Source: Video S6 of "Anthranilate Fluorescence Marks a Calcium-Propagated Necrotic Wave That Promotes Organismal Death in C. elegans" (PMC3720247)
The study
The authors kill nematodes in several ways, or let them die of old age, and use the worm's own blue fluorescence and reporters of calcium and pH to study what happens in the intestine around death.

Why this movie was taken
It is part of the pH measurements. A worm carrying the pH sensor pHluorin in the cytosol of its intestinal cells (Pnhx-2::pHluorin) is killed with the oxidant tert-butylhydroperoxide; the protocol is 7% for 5 min, then imaging on an agarose pad. The single panel is a false-colour ratio image (excitation 410 and 470 nm, emission 535 nm, 100x): red is higher pH (about 7.4), green intermediate, dark blue lower (about 6.4); black is background. The methods give 15 s between images for pH and 10 s for the killing protocol, so the interval here is unsure. No clock or scale bar is visible. The caption puts the anterior intestine at top right, but the intestine runs from upper left to lower right, so which end is anterior is unsure.

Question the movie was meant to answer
Does cytosolic pH in the intestine change around death, and if so, when and where?

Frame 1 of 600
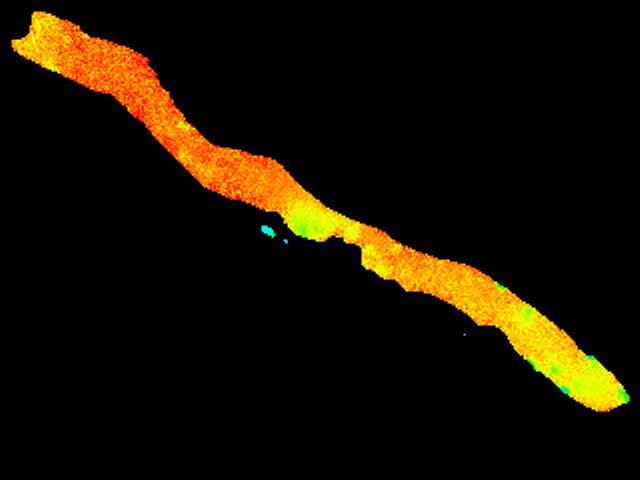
The worm's intestine is a tube of 20 large epithelial cells, four in the first ring and then eight pairs, around a lumen and coupled by gap junctions. Each cell absorbs food, stores lipid and yolk, and packs acid and waste into lysosome-like gut granules. Proton pumps and Na⁺/H⁺ exchangers keep the cytosol near neutral while the lumen and granules stay acidic, so the gradients depend on ATP and intact membranes. t-BOOH attacks thiols and lipids and probably undermines both. The experiment asks whether, where and when the cytosol acidifies as the animal dies.

By the protocol the worm has already had its oxidant dose, yet its intestinal cells still hold pH mostly in the upper part of the calibrated range, so there is no general collapse. The cytosol is not uniform: the blunt half reads most alkaline except for its very end, where the notched cells read somewhat lower than the cells behind them, and pH also drops toward the tapered end. A distinct lower-pH patch sits mid-body. It could be locally stressed cells, or tissue such as eggs or vulva adding autofluorescence. Small low spots near the tapered end may be granule-rich areas or weak-signal edges. One frame cannot say whether these differences are normal or early injury. The notch suggests the anterior end, because the posterior pharyngeal bulb sits partly inside the anterior intestine (PMC5863043), but the pharynx is not visible here.

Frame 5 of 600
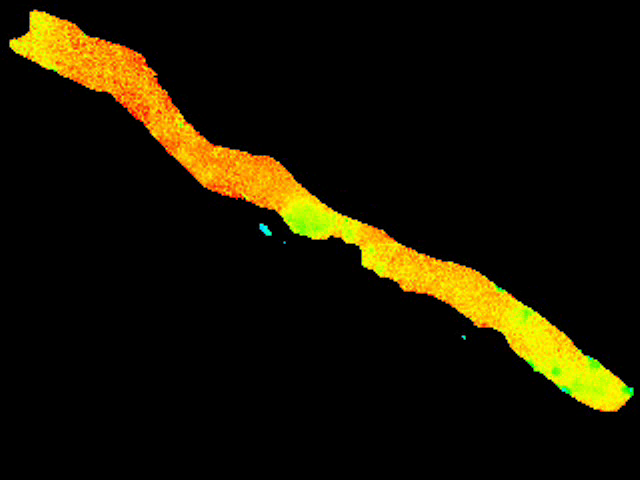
The intestinal cells read slightly lower in pH than at the start, along the whole organ at once, by roughly 4% of the calibrated range in the blunt half and somewhat less in the tapered half. The fall is a single step between two successive images, so its time course within the interval is unknown. No front passes from cell to cell, so this looks like a shared shift, not a signal spreading through gap junctions.

A mild, organ-wide proton load would fit if oxidant damage is starting to outpace proton export. But a small signal outside the intestine drops by about as much, so a sensor or illumination response to the first exposures is at least as likely. The mid-body patch and the spots near the tapered end keep their places and read a little lower too, so their relative difference persists. Most cells still hold pH well above the acidic end, so homeostasis has not collapsed.

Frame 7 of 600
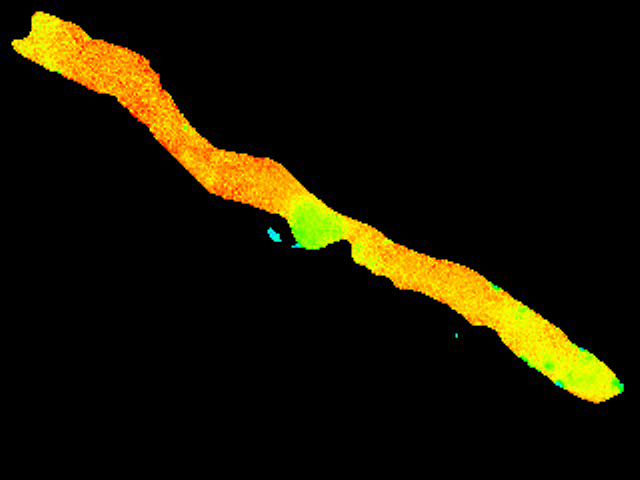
The worm's mid-body shortens in one quick step between two successive images, while cytosolic pH along most of the intestine stays about where it was. The tissue on either side of the lower-pH patch draws together, the tapered end pulls in slightly, and the patch bulges out between them, roughly twice as large and reading slightly lower. A small shortening like this suggests that body-wall or egg-laying muscle contracted, so some muscle may still be working. Death contraction is also possible: in other t-BOOH-killed worms body-wall muscle contracts in a wave, usually head to tail (PMC5863043). Here the blunt end barely moves, so no such wave is visible. A defecation-like contraction is a third possibility, since in living worms the gut cytosol acidifies briefly with that movement (PMC9374441).

The patch's growth is probably mostly mechanical. It came with the movement, and the neighbouring intestinal cells did not clearly acidify, as they should if protons or a death signal were crossing gap junctions. Displaced eggs or vulval tissue, or gut moved out of focus, would fit better, though local injury is not excluded. The earlier organ-wide fall has barely continued, although a single new image is little evidence.

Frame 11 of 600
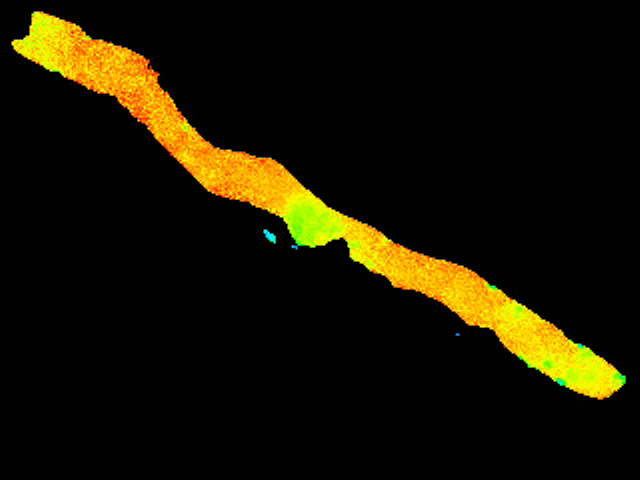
The worm is still making small movements, and most of its intestinal cells are not acidifying progressively. Over two new images the tapered end first stretches outward, then draws back together with the mid-body toward the blunt half, which barely moves. Stretch followed by retraction suggests that some body-wall muscle is still contracting and relaxing, rather than locked in one lasting contraction, although passive settling on the pad is possible.

Cells just behind the tapered tip regain a little pH as this happens. The blunt half instead drifts marginally lower, and the cells at the notched end remain below those behind them, so the two halves are beginning to move in opposite directions. The mid-body patch also reads slightly less acidic and keeps roughly its size, with no low-pH zone spreading into its neighbours. These partial reversals argue against a steady proton leak everywhere and against bleaching as the only cause of the early fall. Proton export may be recovering locally in the tapered half, but the tissue moved at the same time, so a change in focus could produce steps this small.

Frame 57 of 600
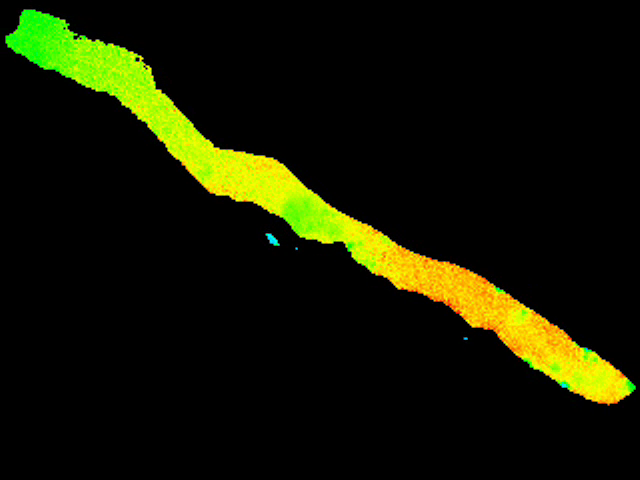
A sustained acidification has now started in the intestinal cells at the blunt, notched end and is advancing along the organ. The end cells fall first and furthest, gradually at first and then faster, to about the middle of the calibrated range. The cells behind them follow in order, leaving a smooth pH gradient that reaches the mid-body. The tapered half meanwhile recovers from its early dip to slightly above its starting level, then slips back late in the interval but stays high. These opposite trends argue against bleaching or a uniform oxidant effect.

The order suggests a spreading injury signal, or cells failing in sequence. In other *C. elegans* work, necrotic calcium waves cross the intestine, and granule lysis can release acid (PMC3735983), but neither is visible here. The mid-body patch stays low without seeding the change, so it is not the source. If the notch is where the pharynx meets the gut, the direction is anterior to posterior, the usual one for intestinal death waves in t-BOOH-killed young adults (PMC5863043), but the orientation is not proven. The tapered half stays slightly shortened for most of the interval and starts to extend again only near its end, about when the mid-body begins to acidify clearly.

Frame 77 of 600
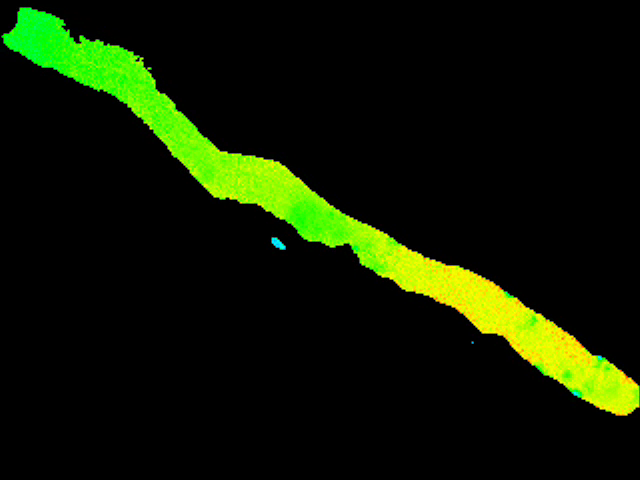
The acidification has now spread to the whole intestine: cells of the tapered half, which had held the highest pH, also lose it, step by step. Cells nearest the mid-body fall first, shrinking the high-pH zone farther along, and the cells toward the tapered tip also drift lower. The mid-body cells and the rest of the blunt half keep falling, while those at the notched end, already mid-range, drop less. The gradient therefore moves down the organ without a sharp front.

A single load of protons shared through gap junctions should have let the notched end recover as its neighbours acidified. It did not, so either cells along the organ are gaining acid themselves, through failing ATP-driven export or leaking granules with staggered onsets, or the first cells keep supplying it. Some shared sensor drift cannot be excluded. The mid-body patch falls less than its neighbours and blends in, further evidence it is not the source. The body also lengthens slowly, by about 2%, carrying it just past its starting length. Muscle tone may be fading, as the death contraction of other t-BOOH-killed worms is transient (PMC5863043).

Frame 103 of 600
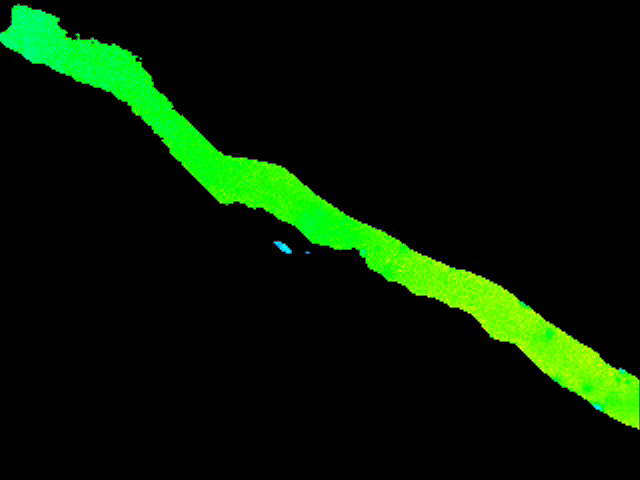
Acidification continues in every visible part of the intestine, and the cells that held out longest are now catching up. The mid-body cells and those of the tapered half fall most, ending the high-pH zone, although the tapered half still reads higher than the rest. The cells at the notched end lose less but slip just below mid-range, so the head start along the organ is narrowing without being erased.

If gap junctions were only sharing out protons already present, the most acidic cells should have risen. Their further fall supports a continuing acid load, whether generated in each region or partly fed from the first cells to fail, and probably from failing ATP-driven export, granule leakage or both. The small low-pH spots in the tapered half do not spread as the tissue around them approaches their level, so they do not look like its acid source.

The body keeps lengthening, by about 4% more, carrying the tapered tip out of view. Fading muscle tone would fit, but swelling or passive slackening remains possible.

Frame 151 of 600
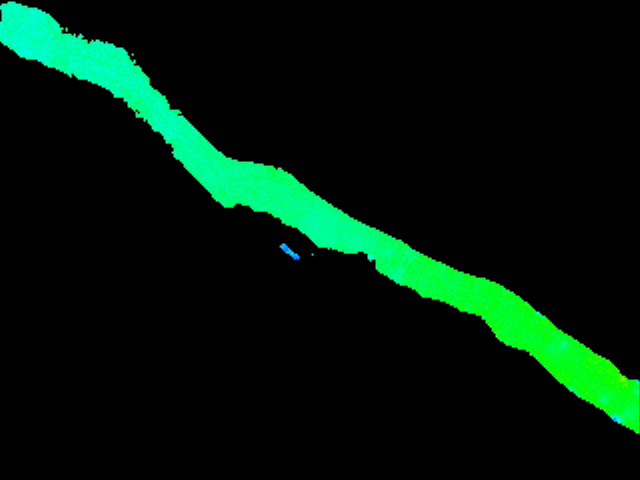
The intestinal cells continue to acidify along the whole organ without a plateau, but the fall is already slowing, most in the half that failed first. The rate drops by nearly half across this interval in the blunt half and mid-body, and only by about a quarter in the tapered half. Cells at the blunt end now read clearly below mid-range, the mid-body has dropped just below it, and the tapered half, though still highest, has lost its remaining above-mid-range pH almost everywhere. The mid-body and tapered half again fall more than the blunt end, so the gradient flattens but keeps its direction. No region recovers, suggesting that proton export cannot keep up, probably through ATP loss, granule leakage or both; the sensor cannot separate these. The slowing would fit proton gradients starting to run down. The small low-pH spots fall with their surroundings rather than spreading.

A tiny signal outside the intestine beside the mid-body also drops. If it is not living tissue, some of the shared fall may be bleaching or background drift, although that would not explain the earlier staggered onset. The body stretches a further 4% or so, now toward both ends, and the notched rim starts to pass out of view, consistent with continuing slackening or swelling.

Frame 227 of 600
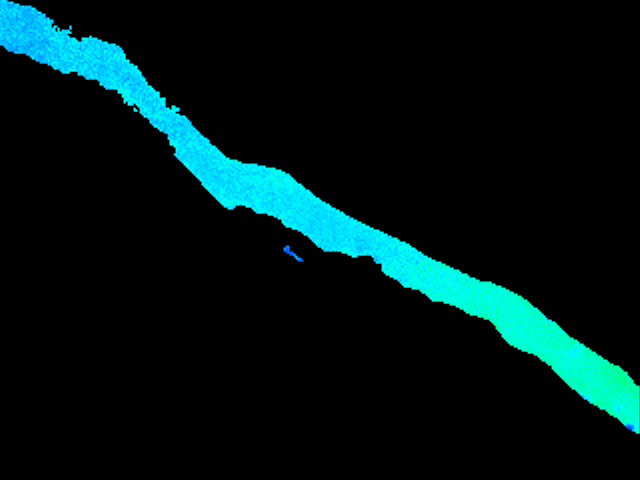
The intestinal cells keep acidifying, so proton export is still losing to the acid load, but everywhere more slowly than before. Cells at the blunt end drop to roughly the lower quarter of the calibrated range and the mid-body nearly joins them, making the blunt half close to uniform. The tapered half falls about half as much again as the blunt end, so the difference between them narrows markedly, and what gradient remains lies mostly between mid-body and tapered half. The tapered half, still highest, now reads about where the blunt end was at the start of this interval, suggesting the same decline running later rather than protection.

Such a smooth, slowing fall fits cytosol drifting toward the acidity of granules and lumen as pumping and membranes fail, though none of these is seen directly. The low-pH spots in the tapered half nearly merge with their surroundings. The signal outside the gut drops again and the neck between blunt half and mid-body starts to lose signal at its edges, so a fading sensor may exaggerate the late fall. Lengthening continues toward both ends, by about 4%, and the notched rim is now out of view.

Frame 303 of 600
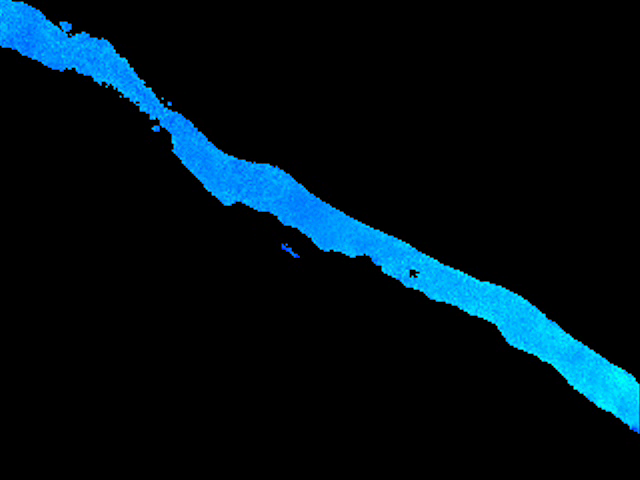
The intestinal cells keep acidifying, but the decline has slowed strongly, to well under half of its mid-movie pace by the end of the interval in every region, as if the cytosol is nearing the acidity of its surroundings or compartments. Most of the blunt half's fall comes early in the interval. The mid-body has caught up, reading about as low as the first-failing end, so the original gradient there is erased. The tapered half falls furthest and, though still highest, now reads about where the blunt half began the interval. This convergence supports staggered onsets rather than different vulnerability; failing proton export, granule leakage or both remain probable causes.

The sensor signal also drops out at the neck between blunt half and mid-body, and in a small gap just beyond the mid-body that grows from brief flickers and then stabilises. Bleaching, sensor leakage or thinning could explain this, so neither proves rupture. The signal outside the gut changes little, but it is already near the acidic limit and cannot exclude drift. Slight lengthening continues, mainly toward the blunt end.

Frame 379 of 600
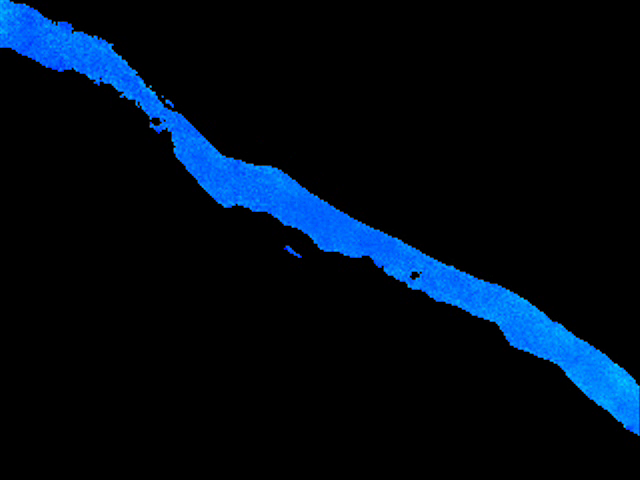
The intestinal cells are converging on one acidic state, with the last-failing tapered half doing most of the remaining falling. It drops steadily through most of the interval, at about half its earlier pace, to slightly below the level the mid-body held at its start, while the blunt half and mid-body fall only a little further. Every region has now slowed, and those that failed first are closest to stopping, as expected if each runs the same decline with a different onset and its proton gradients run down toward equilibrium. Reduced pHluorin sensitivity or sensor loss near the acidic end could also flatten the curve.

The original gradient survives only as a slight excess in the tapered half. The mid-body is now about the lowest, and cells at the visible edge of the blunt end read slightly higher than their neighbours, so later pH does not simply track order of onset. The signal gap beyond the mid-body does not grow, which argues against progressive local rupture, and lengthening has almost stopped.

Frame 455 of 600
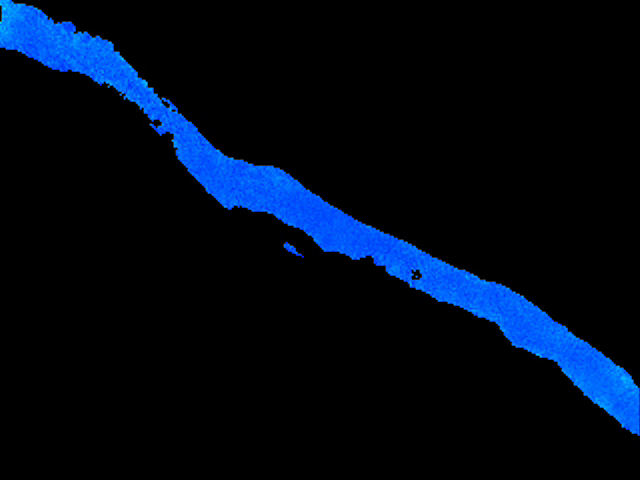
The intestine is approaching one uniform acidic state. Cells of the tapered half again fall most, fairly steadily, and most now read almost as low as the mid-body, with only a trace of the old excess in the last part still in view. The mid-body and most of the blunt half drop only slightly. The last-failing region thus ends up near the same low pH, which supports delayed onset rather than protection, with proton gradients probably running down toward a common equilibrium. Because this is close to the sensor's acidic limit, the shared endpoint could be partly set by pHluorin.

The very edge of the blunt end is the exception: it now reads highest. True recovery in the first cells to fail is unlikely; dimming sensor against residual autofluorescence could shift the ratio there. The concave rim of this end also edges back into view, so the blunt end has drawn back very slightly, and the long lengthening has ended. The cells there have not visibly ruptured. The gap beyond the mid-body only flickers and no quick movement occurs, so no progressive rupture or muscle activity is evident.

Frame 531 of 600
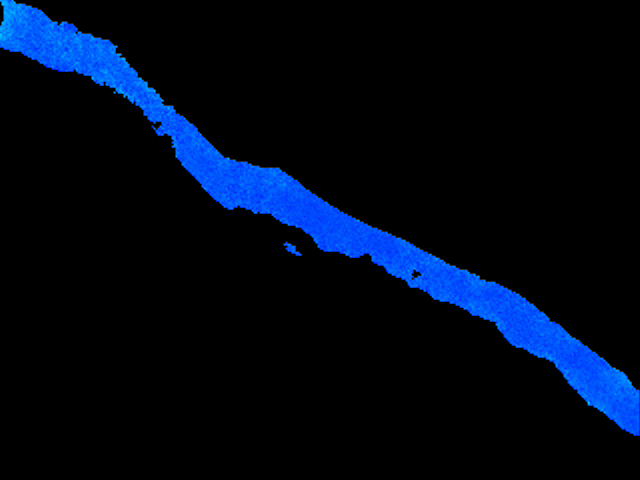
The intestine has almost finished acidifying, and the last pH difference along it has nearly closed. Cells of the tapered half drop one more small step, mostly early in the interval, and now read almost as low as the mid-body, which barely changes; only a faint excess remains at the margin of the last part in view. The region that failed last has therefore reached nearly the same endpoint and slowed there, as expected if cytosol, granules and lumen are running down to a common acidity, although the sensor's acidic limit could produce the same plateau.

The blunt half no longer falls and, toward its end, reads marginally higher than the rest, so the original gradient is now weakly reversed. Renewed proton export is unlikely in the cells that failed first. Fading pHluorin over residual autofluorescence is more likely, with slow proton leakage outward as an alternative, but the ratio alone does not show sensor brightness. The concave blunt end draws back a trace farther into view and the rest of the body stays still, so this is probably slow settling rather than muscle activity. The gap beyond the mid-body only flickers and shrinks slightly, giving no sign of spreading rupture.

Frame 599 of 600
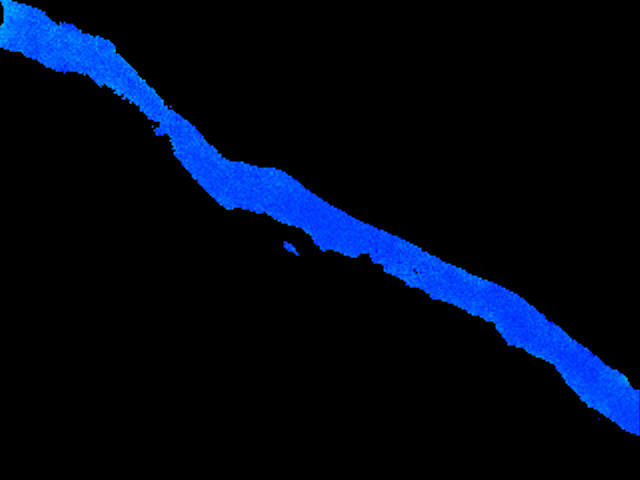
The intestine ends the movie close to a shared acidic plateau, with its last-failing cells still drifting down. The tapered half and mid-body lose one more very small step, gradually, so the tapered half now matches the mid-body almost throughout. The blunt half barely changes and stays marginally higher, which still fits fading sensor over autofluorescence better than renewed proton export. The gap beyond the mid-body nearly fills in, so it was probably weak signal near a detection threshold rather than a ruptured cell.

Overall, cytosolic pH falls from the upper to the lower part of the calibrated range, starting at the blunt end and reaching the tapered half last, without recovery, fast at first and then ever more slowly. The last quick, muscle-like movements came as the blunt end was only beginning to drift down and before the fall spread, but the movie does not mark the moment of death. Failing proton export and granule leakage remain unseparated, and sensor drift may exaggerate the late fall. The notched shape of the first-failing end makes an anterior start likely but does not prove it.

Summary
The intestine is a tube of coupled epithelial cells whose pumps and exchangers keep the cytosol near neutral beside acidic granules and lumen. After t-BOOH, pHluorin reads high along most of the organ at frame 1, lower in a mid-body patch and slightly lower at the notched, blunt end. A small shared dip and brief movements, probably muscular, follow by frame 11. Each image appears in about two successive frames, so the movie holds about 300 images, or 50 min at 10 s per image and 75 min at 15 s. By frame 57 (5–7 min) a sustained acidification from the blunt end grades to the mid-body while the tapered half stays high; the tapered half joins by frame 77 (6–10 min). A given mid-range pH reaches the tapered half about 70 frames (6–9 min) after the blunt end. The fall is fastest around frames 60–115, then slows everywhere, first in the blunt half; the tapered half converges by frames 531–599 (44–75 min), without clear recovery. Meanwhile the body, slightly shortened early on, lengthens by about 15% until about frame 300. Failing ATP-driven export, granule leakage or both could explain the fall; the movie shows neither directly.

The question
Partly answered. Cytosolic pH clearly changes: the intestine goes from the upper to the lower part of the calibrated range (frames 1, 151, 379, 599). Where is also fairly clear: the sustained fall appears first at the blunt end (frame 57), reaches the tapered half by frame 77, and still leaves a gradient at frame 151. When relative to death is not answered, because nothing marks death; the last quick movements, by frame 11, come as the blunt end is only starting to drift down. An anterior start is likely but unproven: the notch matches the end where the pharyngeal bulb indents the gut, and intestinal death waves ran anterior to posterior in 89% of t-BOOH-killed young adults (PMC5863043). One worm without an untreated or pH-insensitive control cannot exclude bleaching, autofluorescence or the sensor's limit shaping the late plateau, and a signal outside the gut also drops, though these explain the staggered onset poorly.

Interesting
First, after the early dip the tapered half recovers to slightly above its starting pH (by about frame 35) before failing, while the blunt end keeps falling. Its cells may briefly boost proton export, or a focus change or the first exposures may mimic this. Confidence is low to moderate. Test with a pH-insensitive reference in the same cells, and by blocking Na⁺/H⁺ exchange or the gap-junction innexin INX-16.

Second, the last-failing cells reach almost the same low pH as the first, suggesting delayed onset rather than protection. If the blunt end is anterior, its first cells may fail early because their vacuoles are the most acidic in the gut (PMC13675006) or because the pharynx is pushed into them during death (PMC5863043). Confidence is moderate for delayed onset, limited by the sensor's acidic end, and low for these causes. Test by aligning regional curves to their onset in many worms, using a lower-pKa sensor with ATP and granule-integrity reporters.

Third, brief movements and a small shortening precede the spread of the fall, and the body then lengthens as pH drops. This resembles the transient death contraction of t-BOOH-killed worms, which usually precedes intestinal necrosis (PMC5863043), and a final length beyond the start could mean the worm was already contracted at frame 1. Swelling or passive settling could also do this. Confidence is low. Test with muscle calcium imaging, brightfield length measurements and muscle-defective or pre-paralysed worms.

